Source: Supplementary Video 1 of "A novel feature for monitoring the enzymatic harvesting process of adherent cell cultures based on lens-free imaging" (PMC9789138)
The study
The authors use a compact lens-free microscope inside a 37 °C incubator to film cultured cells while a harvesting enzyme acts on them, and develop software that measures how much of the cell area has detached from the plate.

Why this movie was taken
It is a visual check of the software. Human periosteum-derived mesenchymal stem cells from donor 3, grown for 5 days in a 6-well plate, are treated with undiluted TrypLE Express. No fluorescent marker is used. Left: reconstructed phase image (comparable to phase contrast). Middle: reconstructed intensity image (comparable to bright-field), which the software uses with the phase image to classify cells. Right: the phase image with software masks, blue for regions called attached and green for regions called detached. Images were taken every 20 s for 20 min; reference images were taken before enzyme was added, but it is not stated which movie frames these are. No clock or scale bar is shown.

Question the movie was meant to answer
How do the cells respond to the enzyme over time, and do the software's attached and detached labels agree with what is seen by eye?

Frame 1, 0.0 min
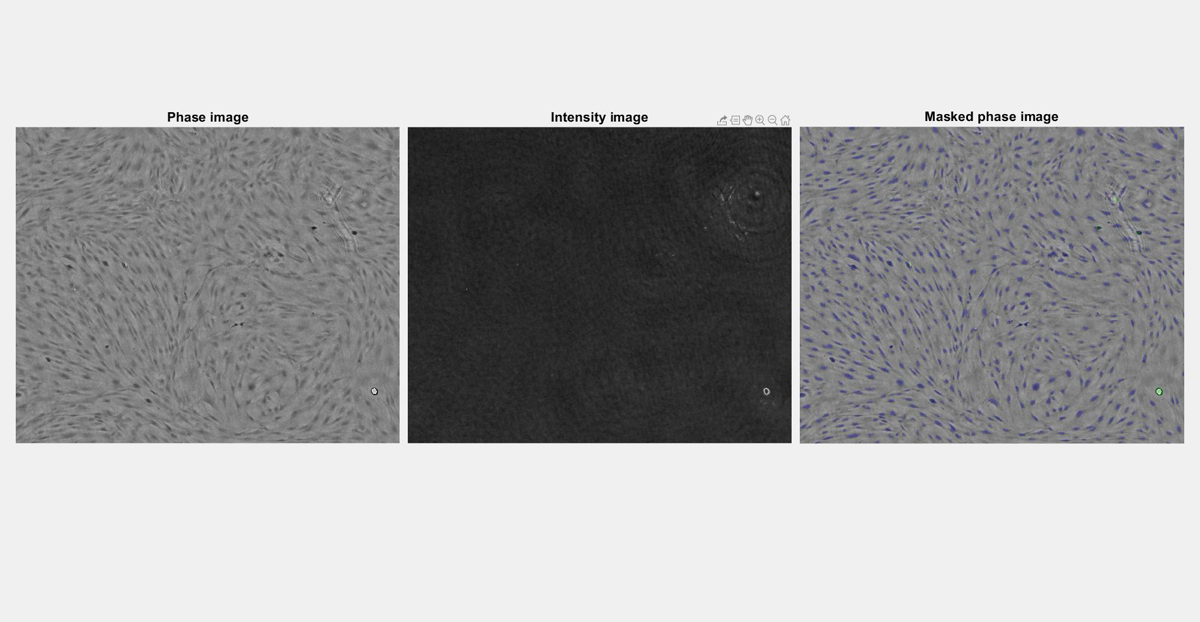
These periosteum-derived stem cells are spread flat and pulling on the plate, forming a nearly confluent sheet after five days of growth. From other work, such cells hold on through integrins bound to matrix proteins such as fibronectin, clustered in focal adhesions and tensioned by actomyosin stress fibres, with cadherins linking neighbours. TrypLE, a trypsin-like protease, cuts matrix and exposed adhesion proteins after lysine and arginine. As anchors fail, contractile tension should pull each cell into a ball, so the experiment asks how quickly adhesion gives way and whether the software tracks it.

For now adhesion dominates: the cells are long spindles lying parallel in streams and whorls, the alignment crowded fibroblast-like cells adopt. Their thin bodies delay light but barely alter its intensity, so the sheet shows in phase yet nearly vanishes in the intensity image. The attached mask marks mainly the thicker, probably nuclear, centres, so it underestimates spread area. A few compact, dense bodies may be rounded or dividing cells, and two of them beside a fibre-like structure already carry detached labels, as does a pale speck at the fibre's end. The main detached label falls on an isolated ring-like object, possibly a floating cell or a bubble. A separate fringed object near the fibre, ringed by broad fringes and probably out of plane, carries an attached label although it doesn't look like a spread cell. No enzyme response is evident, and this frame cannot show whether TrypLE is already present.

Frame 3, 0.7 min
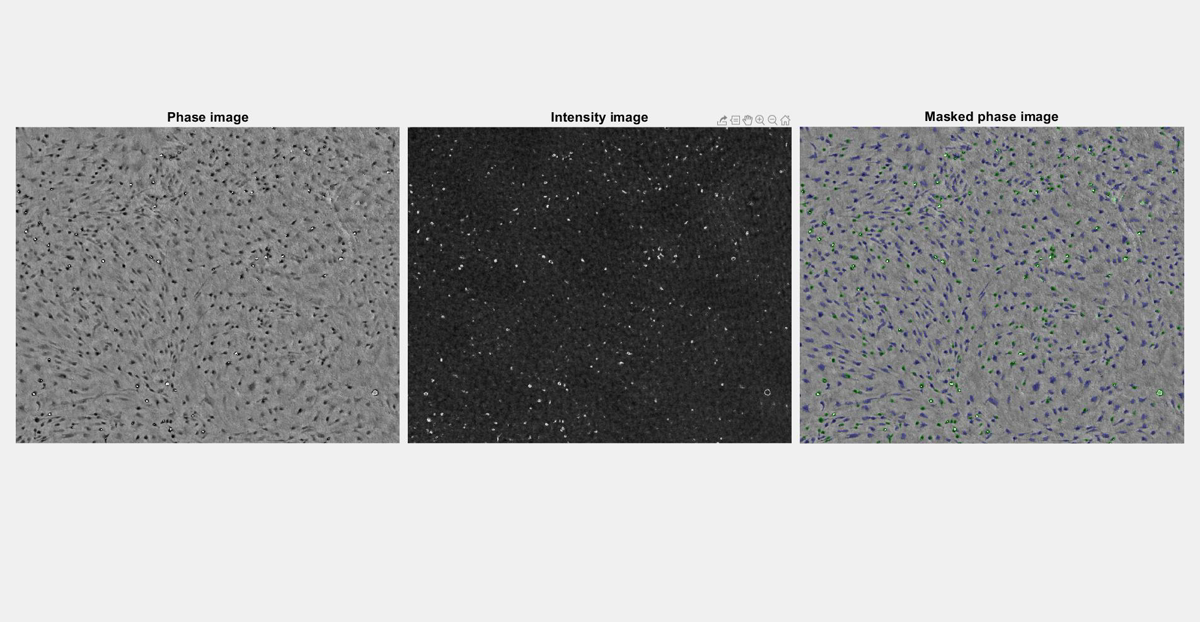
Anchors are now giving way in many of the cells, and contractile tension is pulling them inward. Spindles across the field have shortened into compact, dense bodies, and the streams and whorls are breaking up. A rounded cell is thick enough to focus light like a small lens, so the nearly blank intensity image fills with bright points: only a handful at 0.3 min, then hundreds by 0.7 min. Loss of this kind probably reflects TrypLE cutting matrix and adhesion proteins while actomyosin recoils, though an unseen wash or a longer gap during enzyme addition could make the onset look more abrupt than it was.

The response is uneven: many cells, notably in the left-hand streams, are still elongated and labelled attached. Many cells that have already shortened are labelled attached too, and detached labels make up only about a quarter of the labelled area. They fall on the compact cells that have begun to focus light, so the software lags the first retraction. The labelled cells are scattered singly where the sheet was, so they are rounded, not demonstrably free. The ring-like object has barely moved, making a freely floating cell less likely.

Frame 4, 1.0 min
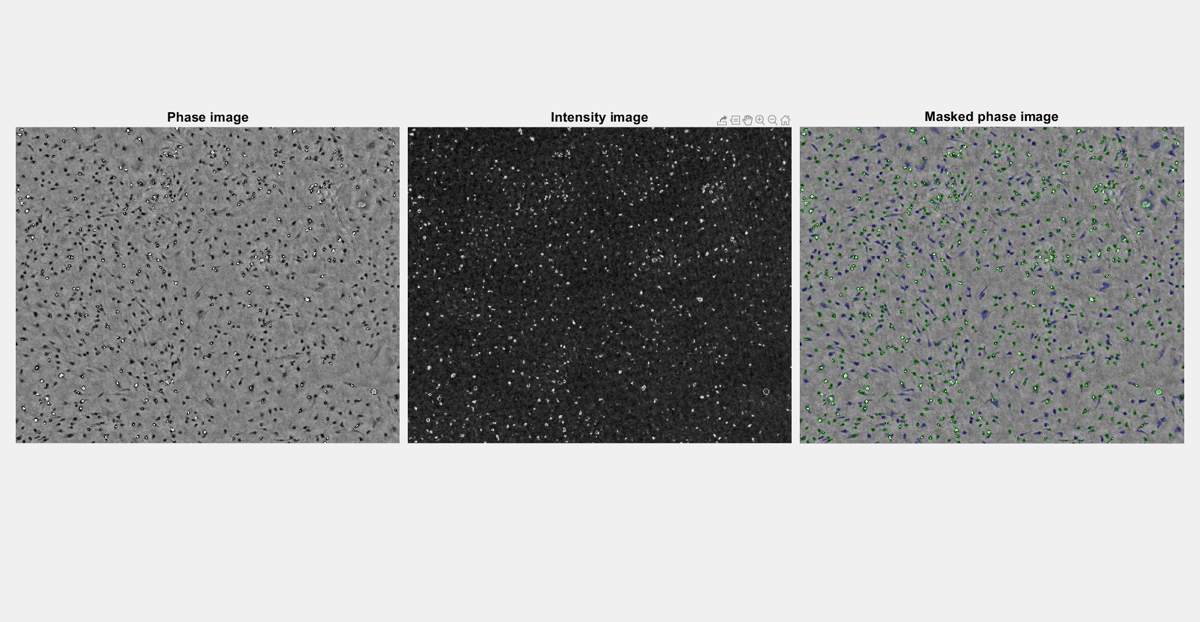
The late responders are now giving way too, so rounding has become the majority state within about 20 s. The left-hand streams, still spindle-shaped at 0.7 min, have mostly collapsed into compact bodies, and light-focusing points in the intensity image have more than doubled. So fast a spread suggests cooperative failure: as some adhesions are cut, tension loads those remaining, and actomyosin recoil finishes the retraction. In HeLa cells detached with Accutase, adhesion loss and ROCK-driven contractility do reinforce each other, and rounding stalls when ROCK or actin is blocked (PMC10165398). EDTA, part of the standard TrypLE Express formulation, probably helps by removing the divalent cations that integrins and cadherins need.

Several cells now appear as small rings in the intensity image, as expected if they are becoming taller spheres, though a shift out of the reconstruction plane would look similar. The detached label now outnumbers the attached one, covering about two thirds of the labelled area. Attached labels remain on elongated cells but also on many compact, dark bodies that don't yet focus light, so the masks report how strongly a cell lenses light more than its outline. Most rounded cells remain dispersed and may still be tethered to the plate; wispy texture between them could be residual matrix or retraction fibres.

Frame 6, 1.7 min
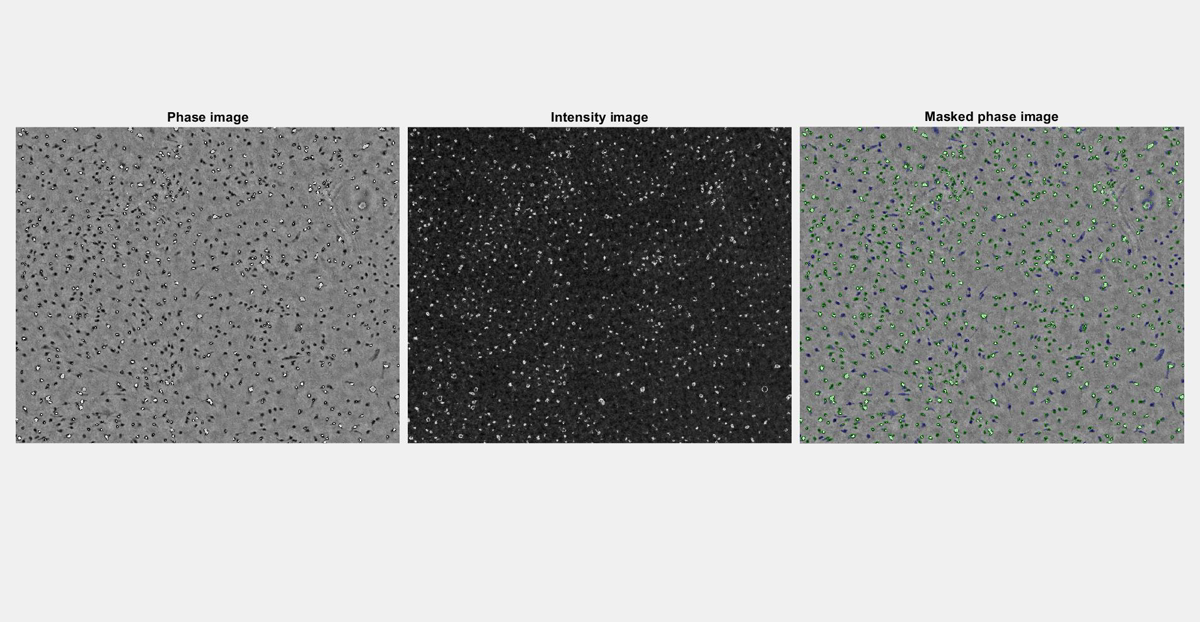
The stragglers are finishing their retraction, and the already compact cells are rounding further. Most of the remaining spindles have shortened since 1.0 min, leaving elongated cells scattered across the field, with only slightly more attached labels on the fibre's side than on the opposite side. These cells probably have stronger or more numerous adhesions, or deposited more matrix. More cells now form small rings in the intensity image, consistent with actomyosin cortical tension pulling each toward a sphere.

The wispy texture between cells has faded, which fits thin processes being withdrawn more than a lasting matrix, though digested matrix would also fade. The rounded cells largely keep their places and clusters, so they are probably still held by a few tethers or simply resting on the plate in still fluid.

Detached labels now cover about four fifths of the labelled area, following the cells that focus light rather than any proven release. The fringed object by the fibre carries both labels at once, an attached rim around a detached centre; it probably lies out of plane, making either label doubtful.

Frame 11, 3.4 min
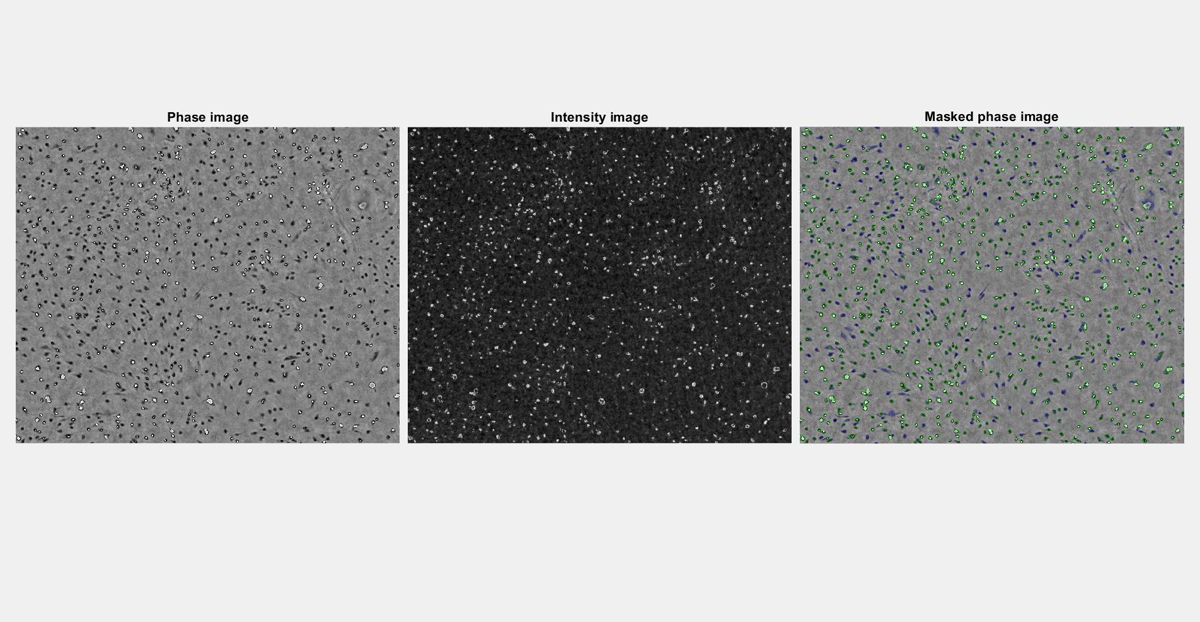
The fast collapse is over, and the cells have entered a slower phase of finishing their rounding in place. Between 1.7 and 3.4 min a few remaining spindles shorten, but most cells were already compact and change little. Most of the available actomyosin recoil has probably been spent, so further change would depend on slower cutting of the last tethers and on cortical tension smoothing each cell.

Individual cells and clusters can still be matched in place, with no obvious drift or loss. Rounding has therefore run well ahead of any visible departure, although a fully released cell could also sit still under gravity without flow.

Attached labels now lie evenly across the field, which weakens my earlier suggestion of a strongly adherent side. Their share of the labelled area has even crept back up, from about 18% to 21%, though no cells visibly respread. Many sit on compact, dark bodies that focus little light, so this small rise probably reflects cells near the software's threshold rather than renewed adhesion. These may be flatter, incompletely rounded cells or misclassifications, so label and shape don't agree everywhere.

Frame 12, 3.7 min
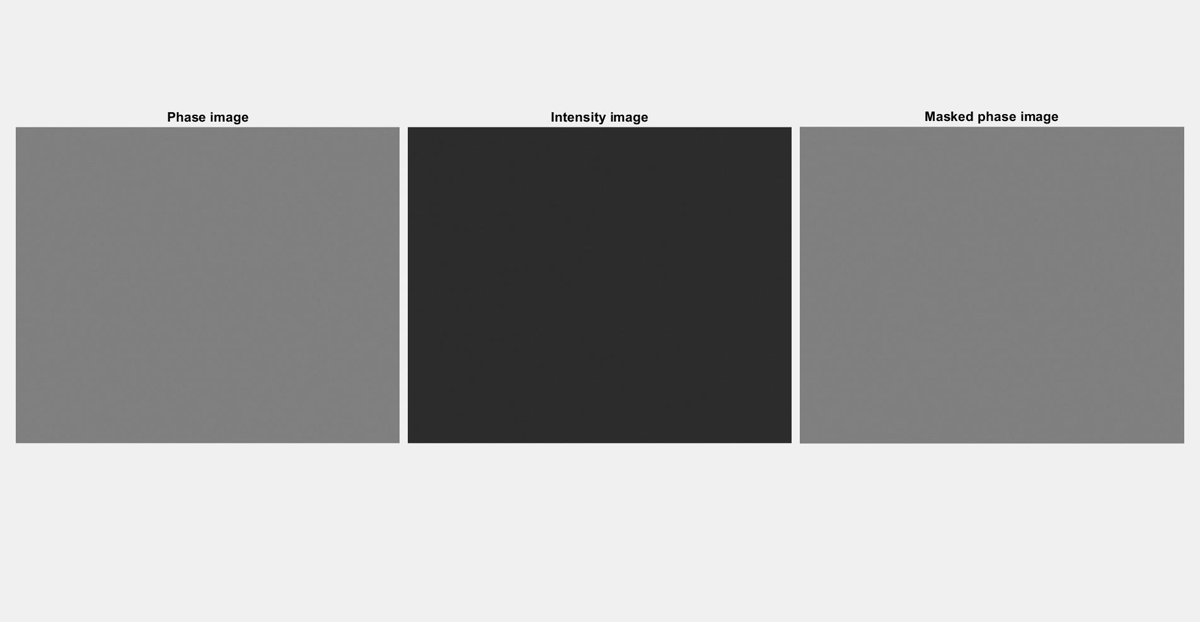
The cells' state can't be read at this moment, and nothing here shows that they left the plate. Hundreds of rounded cells, the remaining spindles, the fibre-like debris and the ring-like object all vanish together within about 20 s, along with the fine background texture that even cell-free fluid would be expected to give. Proteolysis releases cells one by one as their last tethers fail, and the cells were holding their places at 3.4 min. Even a sudden wash or aspiration would probably leave debris, stragglers or residual texture. A failed exposure or reconstruction is therefore much more likely than mass detachment.

Both labels are also missing, so this time point gives no valid measure of attached or detached area and shouldn't be read as complete harvest. Cells reappearing in the same positions would confirm a lost image and suggest that digestion simply continued unseen; scattered or missing cells would instead point to fluid disturbance during the gap.

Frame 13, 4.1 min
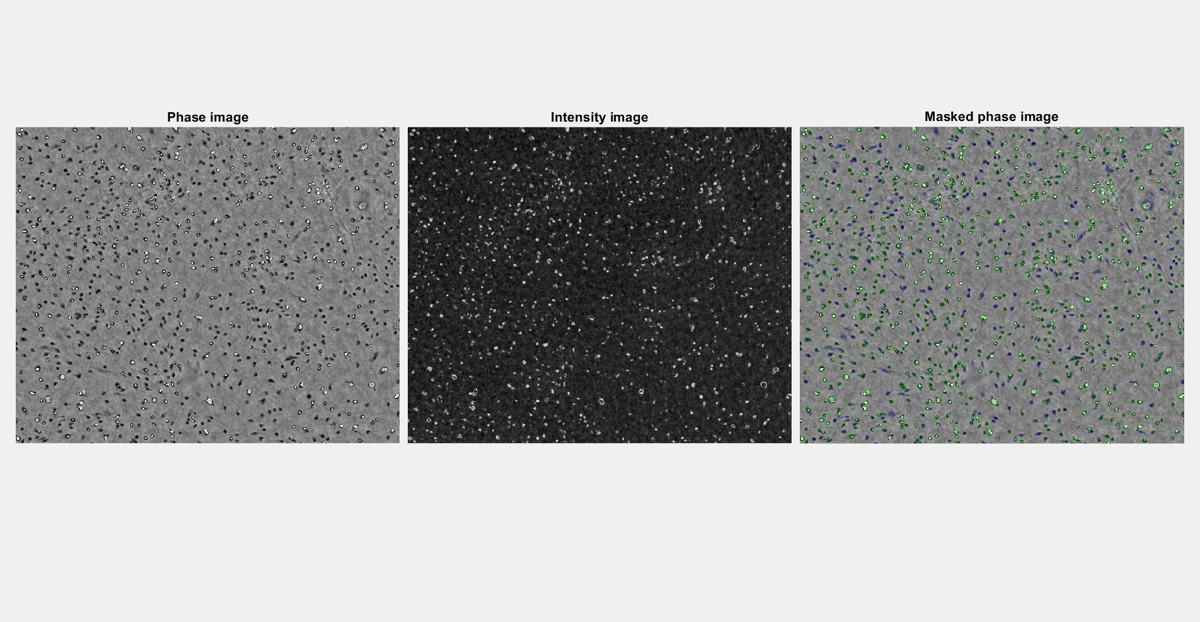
The cells never left. The rounded population is back across the field, still spaced as single cells and loose clusters, with the fibre-like debris and the fringed object again beside each other. Mass detachment couldn't reverse this way within about 20 s, so the blank at 3.7 min was a lost image, and its missing labels should be discarded. A strong fluid disturbance is also unlikely, because it would have scattered any loose cells.

The cells remain in the slow, post-collapse phase: most are compact, some form rings in the intensity image, and a few short spindles persist. TrypLE presumably kept cutting the remaining tethers during the gap, but no release is visible. Some cells have bright rather than dark centres in phase, probably because they are tall enough to delay light beyond the range the reconstruction handles, or lie slightly out of plane. These mostly carry detached labels, while attached labels persist on the spindles and on compact, dark-centred cells, so the masks report how strongly each body focuses light rather than proven release.

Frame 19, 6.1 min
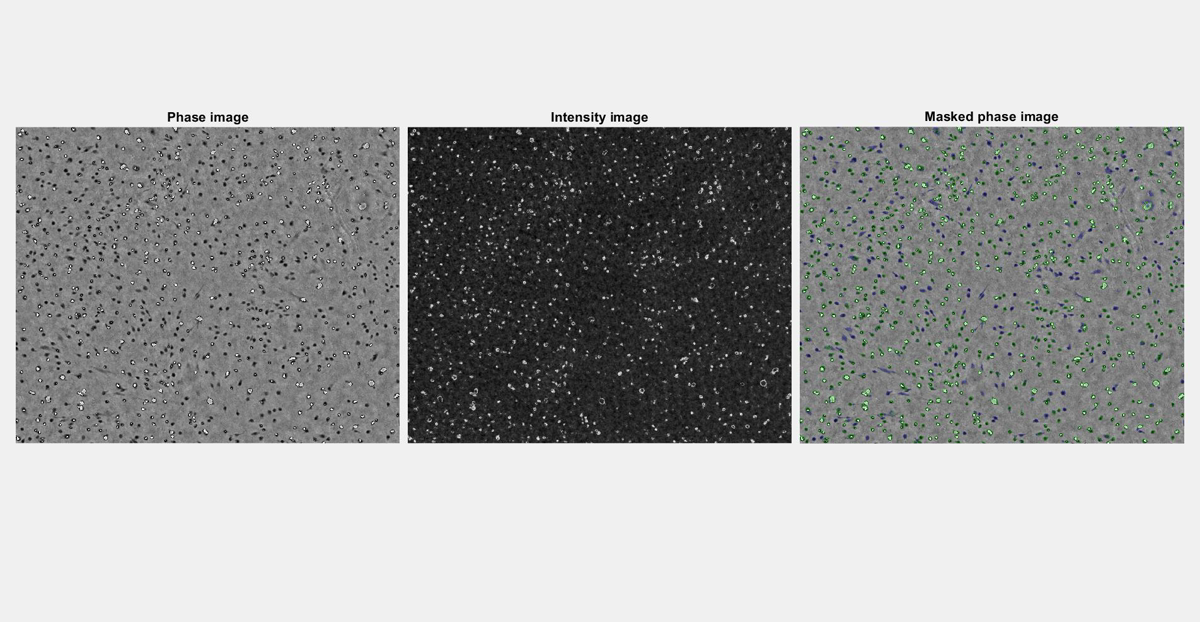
The cells are still rounding up very slowly where they sit, and two more minutes in enzyme have brought no visible mass release. Clusters and single cells largely keep their arrangement, and most cells look much as they did: bright phase centres and intensity points increase only marginally, with no clear difference between parts of the field. Such small gains fit cells becoming slightly taller as cortical tension gathers them toward spheres, though a slight lift from the plate could look the same.

This pace, far slower than the first-minute collapse, suggests that most spread adhesions have already failed. TrypLE is probably still trimming the remaining contacts, but with little stretch left to release, cutting one moves a cell very little. Staying put can't separate tethered cells from loose ones settled in still fluid.

Detached labels gain slightly, from about 79% to 83% of the labelled area, as more cells begin to focus light. Attached labels persist on short spindles and some compact cells.

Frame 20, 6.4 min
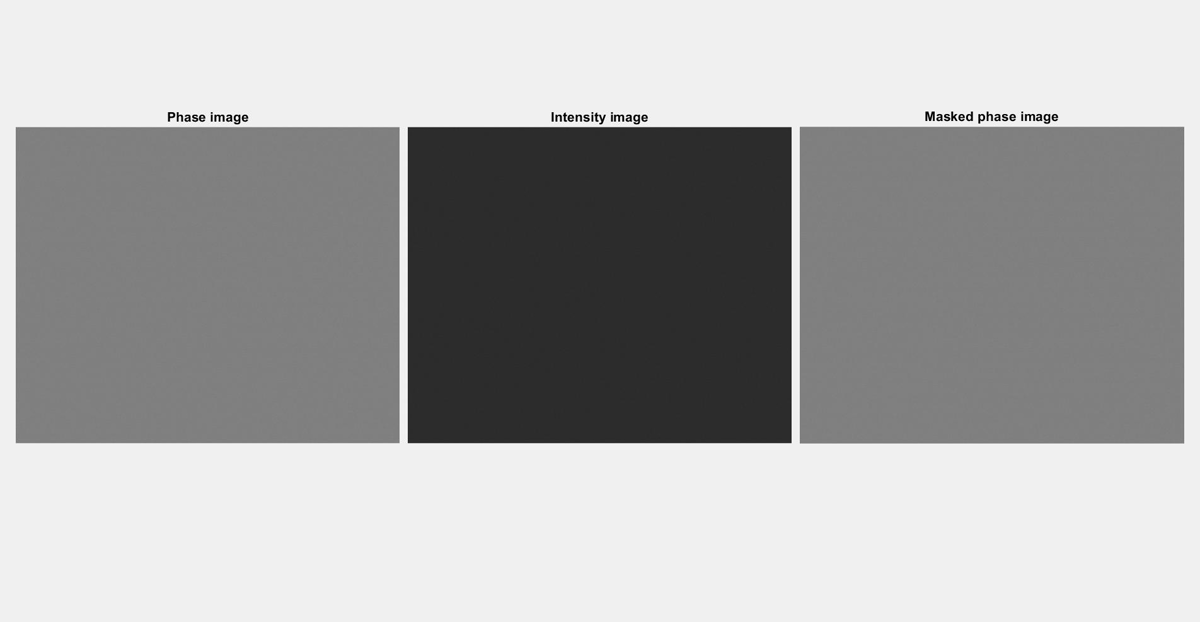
The cells are most likely still sitting rounded on the plate, digesting as before, because this looks like a second lost image rather than a release. Within about 20 s every compact cell, every remaining spindle, the debris and even the background texture disappear together, just as at 3.7 min, when the cells came back in place one image later. TrypLE cutting the last tethers would free cells one at a time, and loosened cells in still fluid should settle or drift within view rather than vanish at once.

The frame itself can't exclude a disturbance of the fluid during the gap; cells reappearing in their 6.1 min arrangement would do so. Both labels are absent, so neither attached nor detached area can be measured here, and a harvest curve should skip this point. Nothing can be said about how much further rounding or tether loss occurred in this interval.

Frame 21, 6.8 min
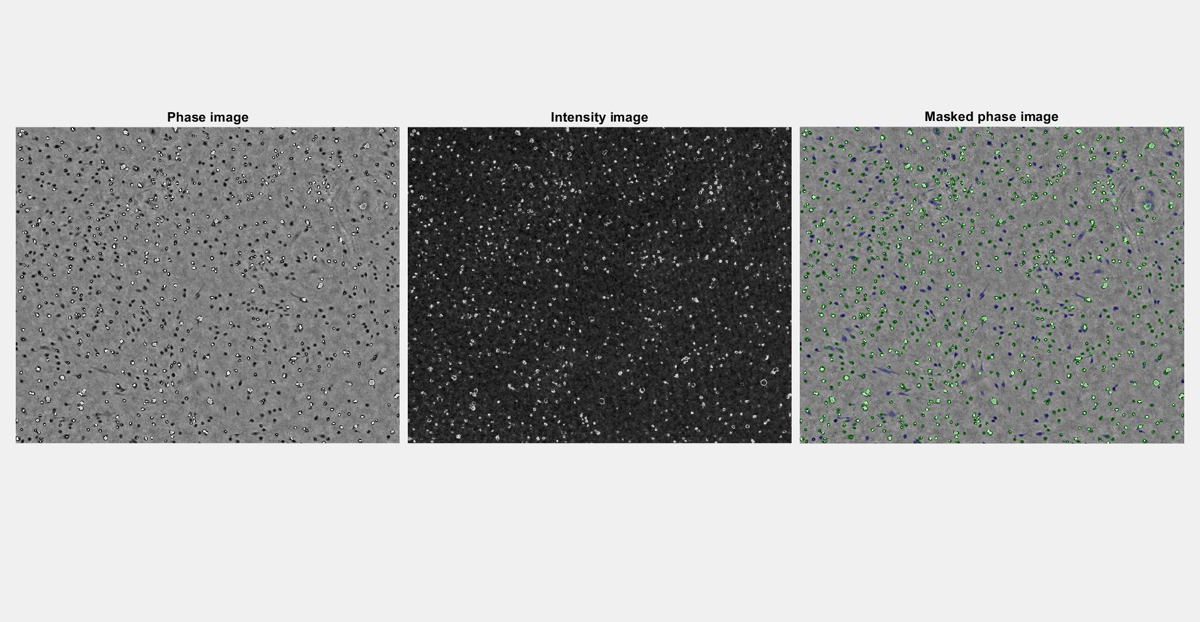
The cells stayed on the plate through the blank, still rounded and dispersed, so 6.4 min was a second lost image, as suspected. Single cells and loose clusters fill the field again, with the fibre-like debris still beside the fringed object. A disturbance strong enough to clear the view would hardly leave this arrangement about 20 s later.

The population remains in the slow phase, with no visible wave of release. Compact cells with dark centres sit among bright-centred ones, and many of the larger cells form rings in the intensity image. This mixture probably reflects differences in cell size, height and remaining contact as TrypLE trims the last tethers and cortical tension rounds each cell at its own pace. Detached labels dominate, while attached labels persist on scattered short spindles and some compact cells. With the fluid apparently still, a cut tether need not move a cell, so neither label proves whether a rounded cell is free.

